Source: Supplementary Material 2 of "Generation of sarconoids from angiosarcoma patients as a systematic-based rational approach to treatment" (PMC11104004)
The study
The authors take surgically resected tumours from patients with angiosarcoma, a rare cancer of vascular or lymphatic endothelial origin, and work on a culture protocol intended to give patient-derived organoid models. They compare the cultures with the original tumours by histology and gene expression, and use them for drug tests.

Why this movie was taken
The file has no descriptive caption and the text does not cite it. From the printed day labels and the file order, it most likely documents the culture step of the protocol, but this is unsure; a drug-treatment series is less likely, as no drug is named in the two frames seen. The cells are probably human angiosarcoma cells from one patient; which patient is not stated. Single-panel, greyscale transmitted-light (apparently bright-field) images, with no fluorescent marker. A label at upper left gives the culture day, Day 0 in the first frame and Day 10 in the last. The frame interval and scale are not given, and it is unsure whether the same field is followed throughout.

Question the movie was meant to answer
What happens to the shape, arrangement and number of the cells over the days in culture?

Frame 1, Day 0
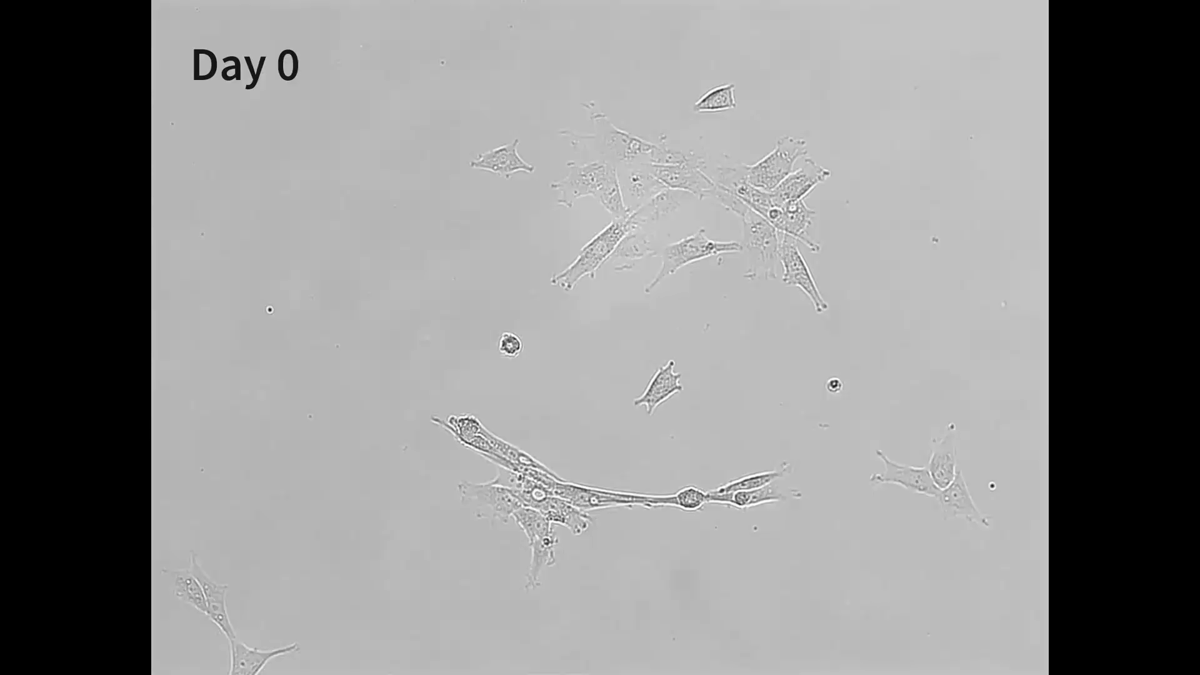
The cells are probably angiosarcoma cells from one patient's tumour, malignant relatives of the endothelium that lines blood or lymph vessels. Normal endothelial cells grip their matrix through integrins and each other through VE-cadherin, and the balance between these adhesions and actomyosin pull decides whether they spread as a sheet, line up as cords or compact into balls. Tumour cells can keep part of this programme while escaping control of division. The culture tests which arrangement these cells adopt over days, and whether they multiply.

At Day 0 the cells are sparse, roughly thirty to forty, and most are already attached: they lie flat and thin, spindle-shaped or polygonal, with pointed protrusions anchored to the substrate. Since spreading takes hours, Day 0 is probably the start of recording or of a culture condition, not the moment of seeding. Many cells touch neighbours in loose patches, while a few sit alone. One group has aligned end to end into a taut, thicker strand, which suggests cells pulling on one another; it resembles an endothelial cord, but no lumen can be shown here. Two small isolated round bodies could be unattached, dividing or dying cells. No compact organoid is present yet.

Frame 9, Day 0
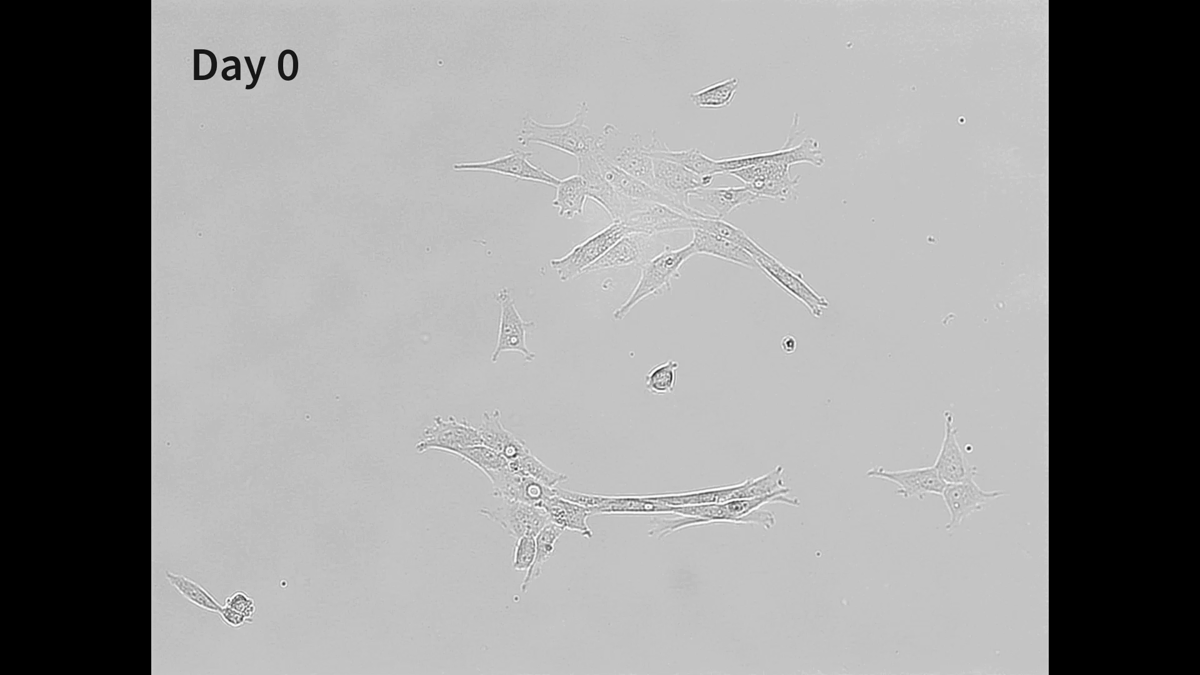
The cells are reworking their adhesions while staying connected: recognisable groups persist, so this stretch follows one field, but almost every cell in them has changed shape. Where one round body lay, a flat, three-pointed cell now sits, so that body was probably a living cell that spread. The other is still small and round and has shifted without spreading, so it is probably loose and perhaps dead.

In the upper patch, edge cells have stretched outward into long spindles, and a formerly separate neighbour now appears joined to it. This fits protrusion at the tips with actomyosin pulling behind, while cell-cell contacts hold. The taut strand survives, but its round bead is gone and cells at one end have flattened, so it is a changing alignment.

A lone polygonal cell has pulled in and partly rounded. In the corner where three linked flat cells lay, two compact, rough-surfaced bodies now sit against a spindle cell, so two of the three have probably let go and rounded. Either could reflect reversible retraction, mitosis or blebbing death. No clear rise in number or compaction is visible yet.

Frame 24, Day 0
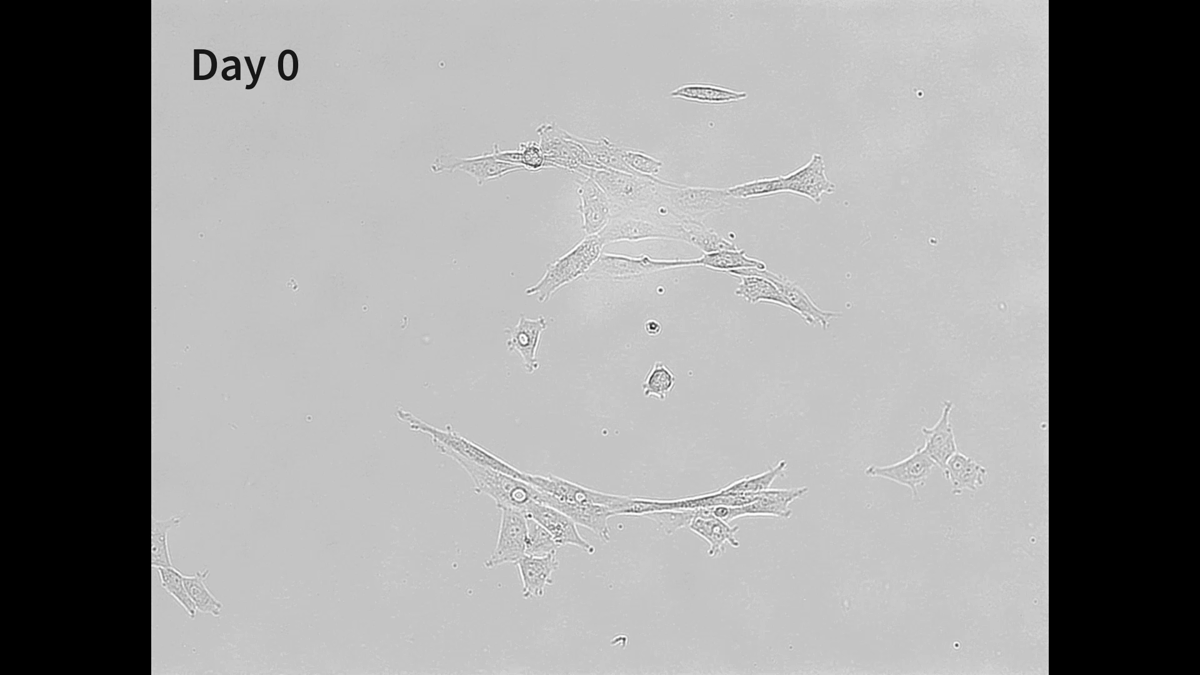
The cells are rounding, respreading and moving while holding on to their neighbours. The two compact, rough-surfaced cells beside the spindle cell have both flattened and put out protrusions, leaving a connected trio. Three linked cells lay in this corner at the start, so the same cells letting go and re-forming their adhesions is the simplest reading; it argues against the blebbing death I had allowed and gives no evidence of division.

The lower group is stretching further into line: cells at its outer end have drawn out into a long spindle, extending the strand into a shallow bow. In the upper patch, one edge cell first pulled in, and later a thin cell bridges two neighbours across a narrow gap. Cells at the far side now trail a slender link behind a fan-shaped front. Contractile pull against persisting junctions would probably produce both arrangements, a rearrangement still in one flat layer, without compaction.

The lone contracted cell keeps short protrusions but has not spread, and the small round body keeps drifting, as a loose, probably dead cell would.

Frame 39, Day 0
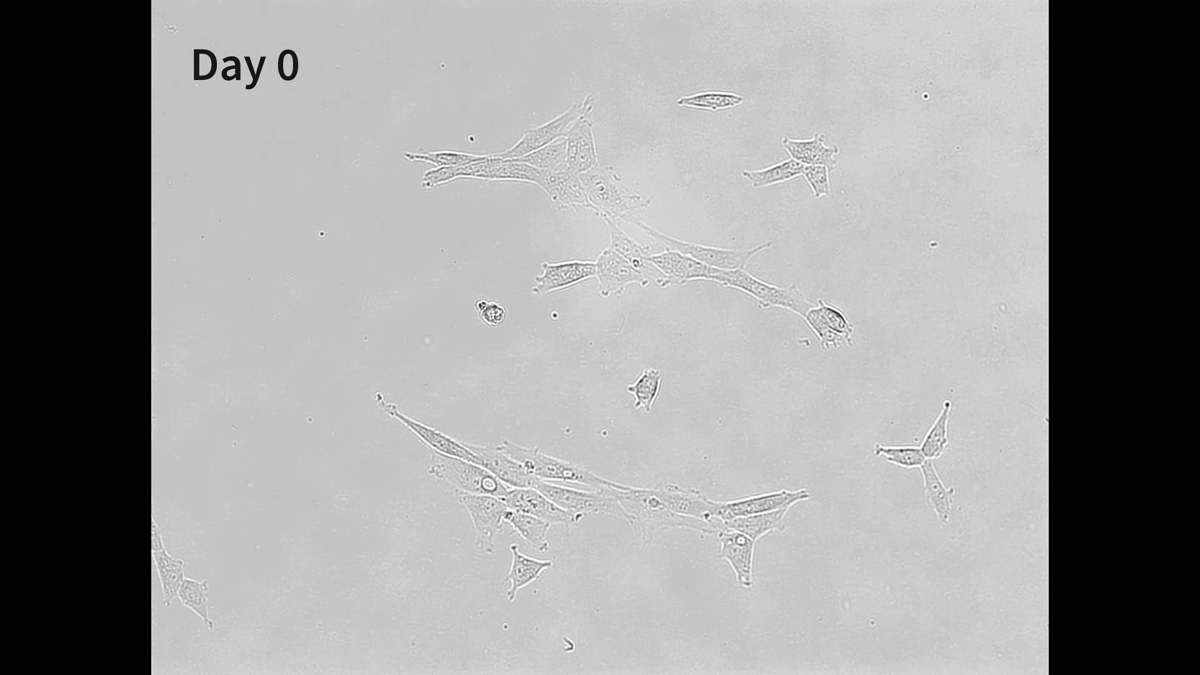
The cells are now breaking some contacts as well as keeping others, so the upper patch is coming apart into smaller groups. The arm that trailed a slender link has lost it, and three cells now sit there as a separate cluster; pull has probably outmatched junctions stretched thin, qualifying my earlier stress on persisting contacts. The patch's broad, flat centre has narrowed to a neck, while its outer cells remain joined as a chain. Below, the taut middle of the strand has widened as cells spread, and one cell has left the group's edge.

Rounding is reversible for some cells. The lone contracted cell became a nearly smooth ball, then put out short protrusions again, without visibly dividing. A ball that swelled in the upper patch is gone, which would fit mitosis and respreading, though no daughters can be traced. Another isolated cell has rounded up and is now rough-surfaced, so it may be dying or dividing. The right-hand trio stays connected. No compact organoid has formed.

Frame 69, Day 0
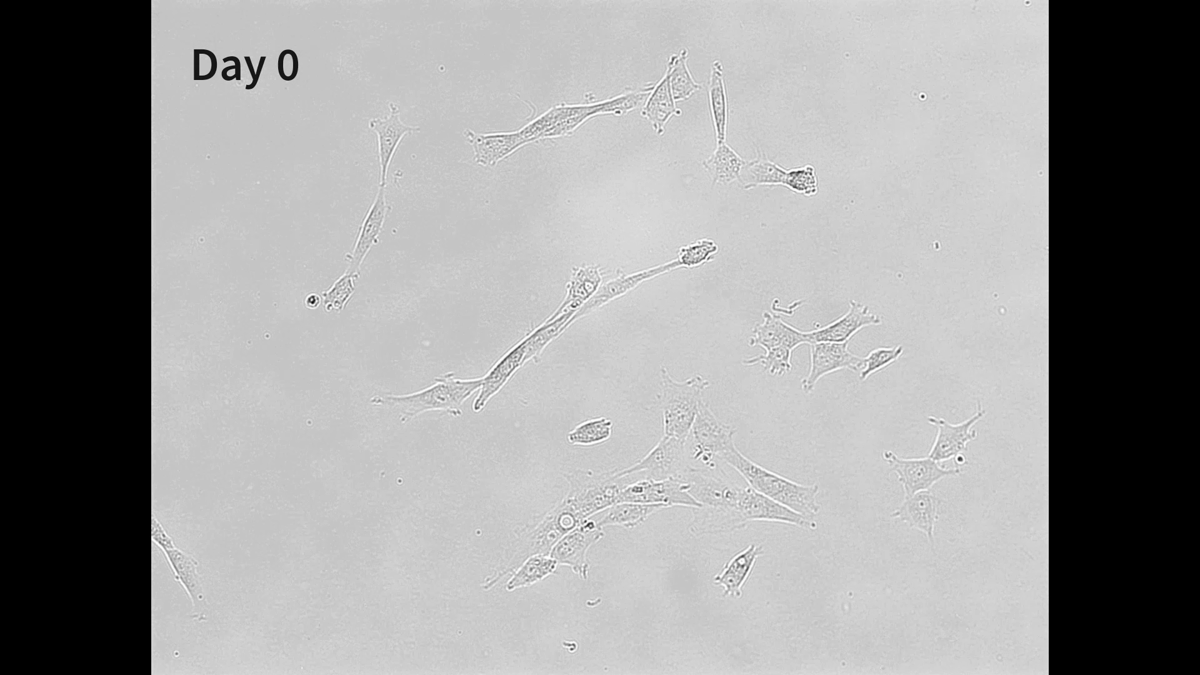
The cells are trading partners: contacts snap under pull, and freed cells attach elsewhere, so loss of cohesion is not one-way. The upper patch's neck and chain thinned to slender links and then parted, leaving a separate cluster on the right, a strand and a three-cell chain above, and a taut diagonal cord in the middle. A long spindle cell left the lower group, crossed the gap and appears to have joined that cord's end. The lone spindle at the top has likewise docked with the nearby trio. Adhesive tips that capture neighbours, combined with actomyosin tension, would probably do this, as in endothelial cord formation.

The lower group has sent out a broad, fan-fronted arm and lost a cell from its far edge. A clear round vacuole persists inside it; its nature is unknown.

The isolated rough-surfaced cell has flattened again around a clear vacuole of its own and joined the central cord, so its rounding was neither death nor a completed division. The small dark ball that lay beside it never spread and has drifted away by itself, as a loose, probably dead body would. Most cells stay flat, without compaction.

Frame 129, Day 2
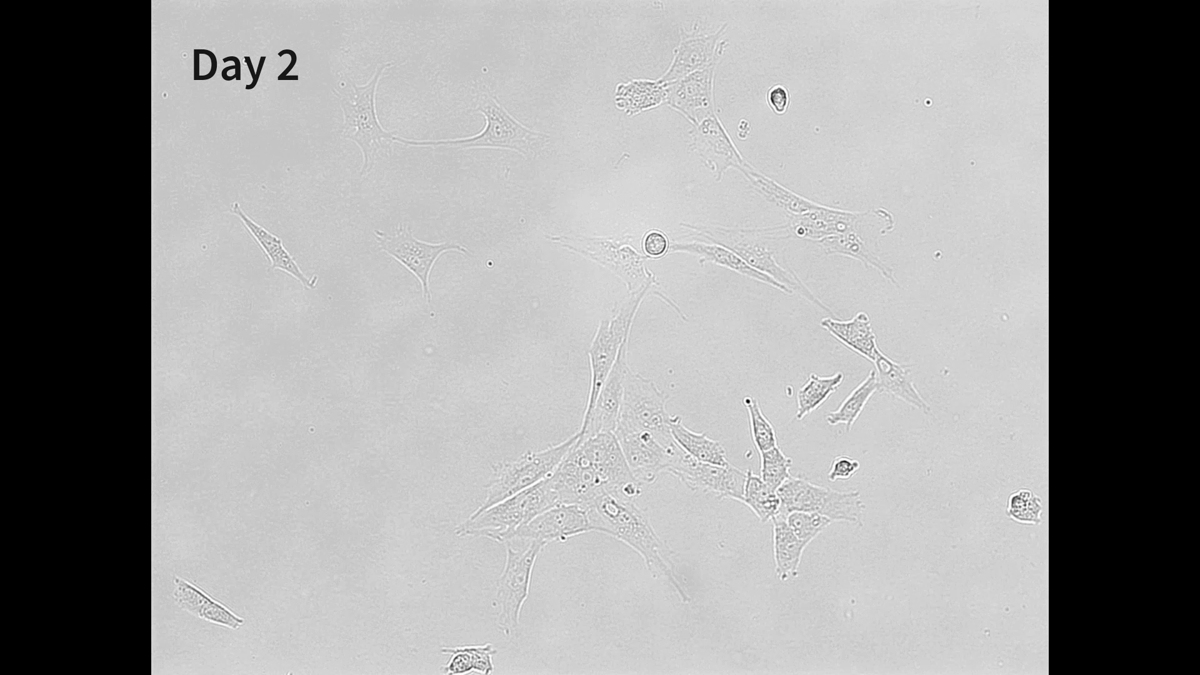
The cells are turning their scattered groups into a looser, branched arrangement, again by breaking and remaking links rather than compacting. The same groups carry across the label change, and eleven different images bear the label Day 0, so that label probably covers much of the time up to Day 2 and successive images are probably four to five hours apart.

The diagonal cord shortened, then stretched and broke up. The lower group was pulled into two parts joined by thin, drawn-out cells, then reconnected. It now sends a taut cord up to flat central cells, while the upper strand has become a chain beside them. Tension along shared contacts probably lines these cells up, as in endothelial networks, though tubes cannot be shown.

Two smooth, equal balls touched at the base of a spindle in the lower group and were gone by the next image, the best candidate yet for a division, though no daughters could be followed. Single smooth round cells came and went within other groups, and another now sits on the central strand; mitotic rounding is possible, and the few extra cells could also be migrants. One cell blebbed like a bunch of grapes, and small dark balls persist, so some cells are probably dying.

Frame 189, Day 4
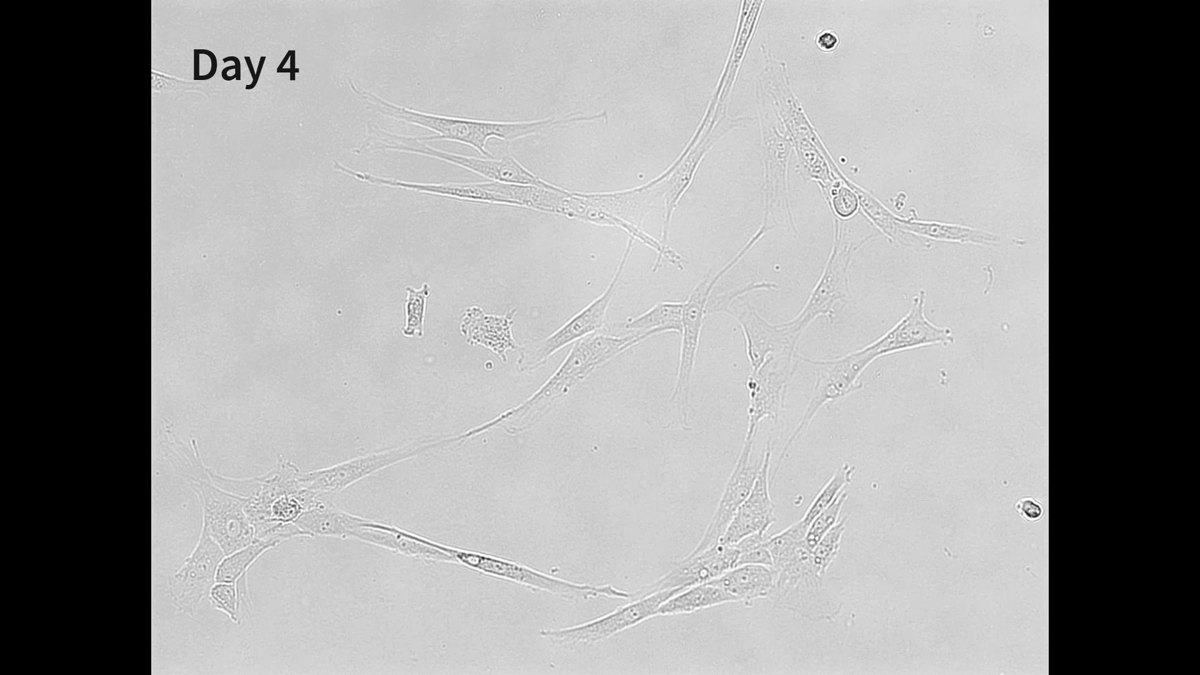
The cells are becoming a network of long cords, because connected cells now stretch far more than before. Much of the flat central group has been drawn out into slender spindles aligned end to end, and taut strands cross the open spaces. One long arc ran unbroken from the upper cells down to the lower left group, then parted midway as that group shifted outward. Polarised actomyosin pulling against surviving junctions probably aligns them, an endothelial-like arrangement also possible for other spindle-shaped cells.

Retraction remains reversible: a three-cell cluster on the right collapsed into a dark, compact mass, respread, met a protrusion from the upper group, and two of its cells now form a long pair beside the network. So that compaction was transient, not early organoid formation.

A granular round body has persisted in the lower left group, too long for ordinary mitosis; a dying, vacuolated or engulfed cell is possible. Roughly 44 cells can be counted, against about 38 at Day 0, within the error of counting and of movement across the field edge. The area they cover has grown by about one and a half to two times, so much of the expansion is cells spreading and stretching.

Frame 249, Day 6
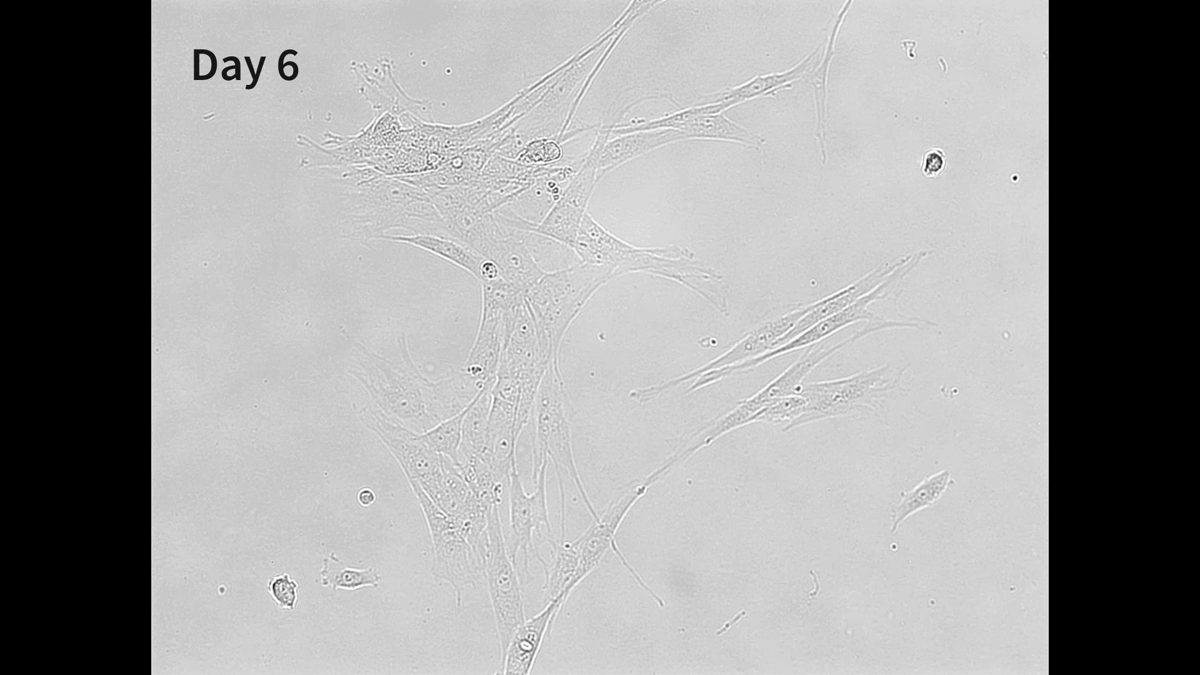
The cells are pulling their open network together into one thick, continuous band. The upper chain and right-hand strands met at a hub, and the central and lower cells then closed a loop around a bare space. The loop opened as its right-hand strand was lost, while the rest drew side by side into a broad column. At its top, cells now overlap in a dense knot. Sustained actomyosin tension through shared contacts probably zips strands together; the knot is the best candidate yet for piling up, but most cells remain flat. Two spindle pairs now lie on the right, one still tethered to the column.

Two touching round bodies appeared briefly in the lower strand. One held a clear vacuole like that in the spindle there just before and just after, so two neighbours rounding together explains them at least as well as division. Migration through the field makes any rise in number uncertain.

A dark ball at the right edge has respread into a flat spindle, so dark rounding alone does not mean death. Other isolated cells alternate between rounding and short protrusions without joining the band.

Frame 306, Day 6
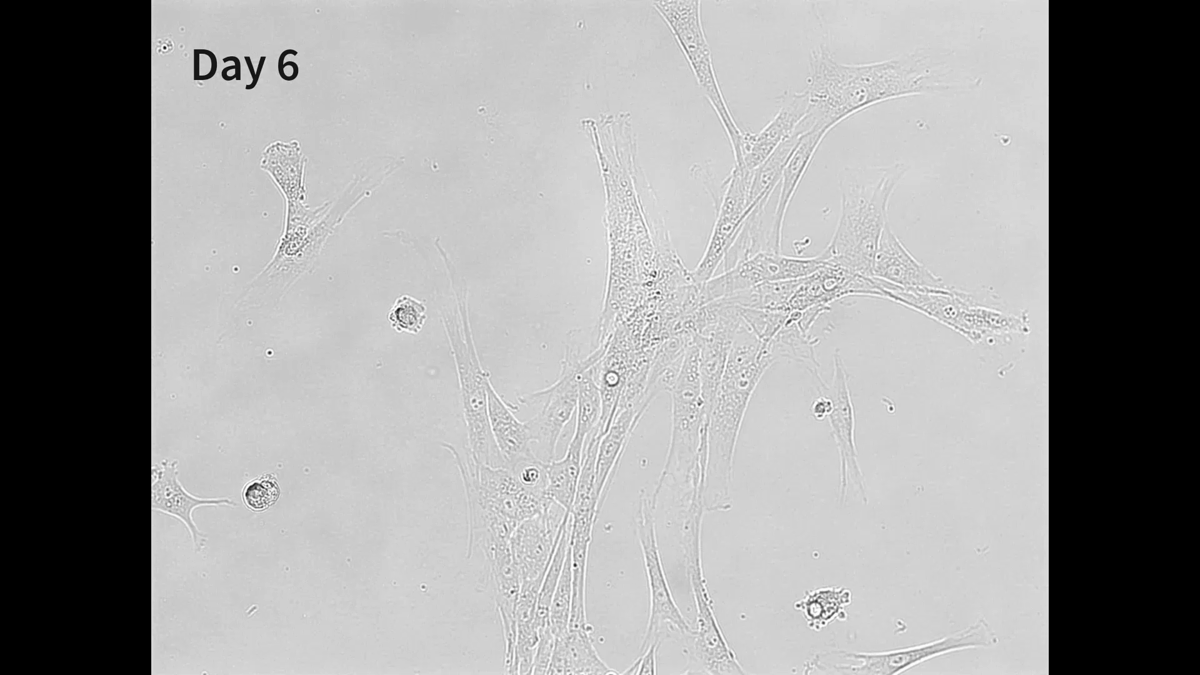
The cells are shifting their pull to a new centre: the band has become a branched hub with arms radiating from it. The dense knot thinned into flat, stretched strands, so my candidate for piling up was transient. The central cells then fanned out and overlapped the right-hand spindles, absorbing most of them into a taut side arm, while others drew out upward. Cells with broad fronts at the arm tips and slender, aligned bodies behind fit traction at the edges balanced by actomyosin tension through shared contacts. The region around the hub now looks thick and granular, but no rounded organoid has formed.

A clear vacuole probably marks one cell throughout, carried from the old knot down into the column, so it is not an immediate sign of death. A second vacuole-bearing cell, on the lower strand, rounded beside a dark partner and was spread again one image later, which makes the touching round bodies a poor sign of division. It then seems to have left the strand and blebbed; stress or early death is possible.

A group on the network's left side broke away and moved outward as a chain. The cells now cover about twice the Day 0 area, but spreading, overlap and traffic across the field edge leave proliferation unproven.

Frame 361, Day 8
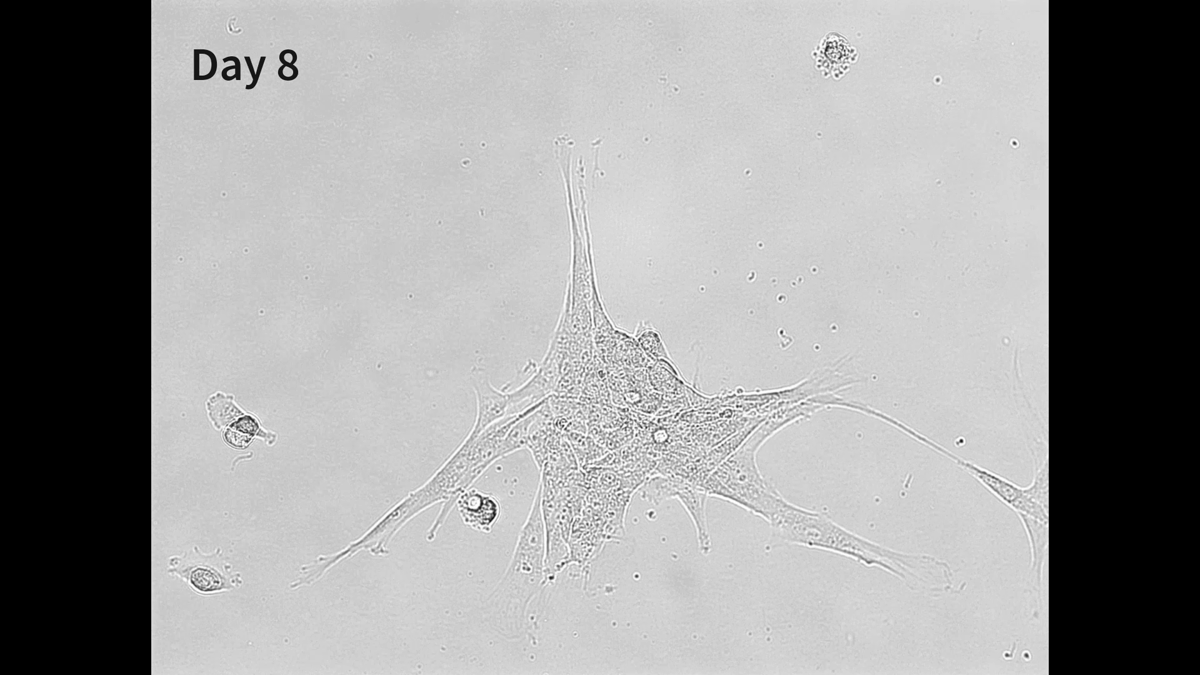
The cells are now gathering their strands into one compact, star-shaped aggregate, the first convincing step toward an organoid in this field. The network first thickened as neighbouring strands drew alongside each other. It also took in cells from outside: a compact round cluster at the left moved up to the network's upper edge and disappeared into it, and the blebbed, vacuole-bearing cell respread and rejoined the lower strands, so that blebbing was reversible. The right-hand arm then bunched into a dark, taut bundle and, late in the interval, the long upper and lower strands shortened into a common body. Contractile pull through shared junctions probably now outweighs the grip on the substrate, so the cells shift from stretching to packing, and the area they cover has fallen by about a fifth to a quarter.

Rounded cell outlines crowd together and bulge from the upper edge, which suggests overlapping layers, though depth cannot be measured here. Arms with fanned tips still anchor the mass, and one remains tethered to a cell at the right, so it is not a free sphere, and earlier knots did reverse.

Clear vacuoles persist inside the mass without obvious breakdown around them, and a dark, vacuole-bearing cell has rounded up beside the left arm. Recruitment and packing explain the denser centre, so growth in number remains unproven.

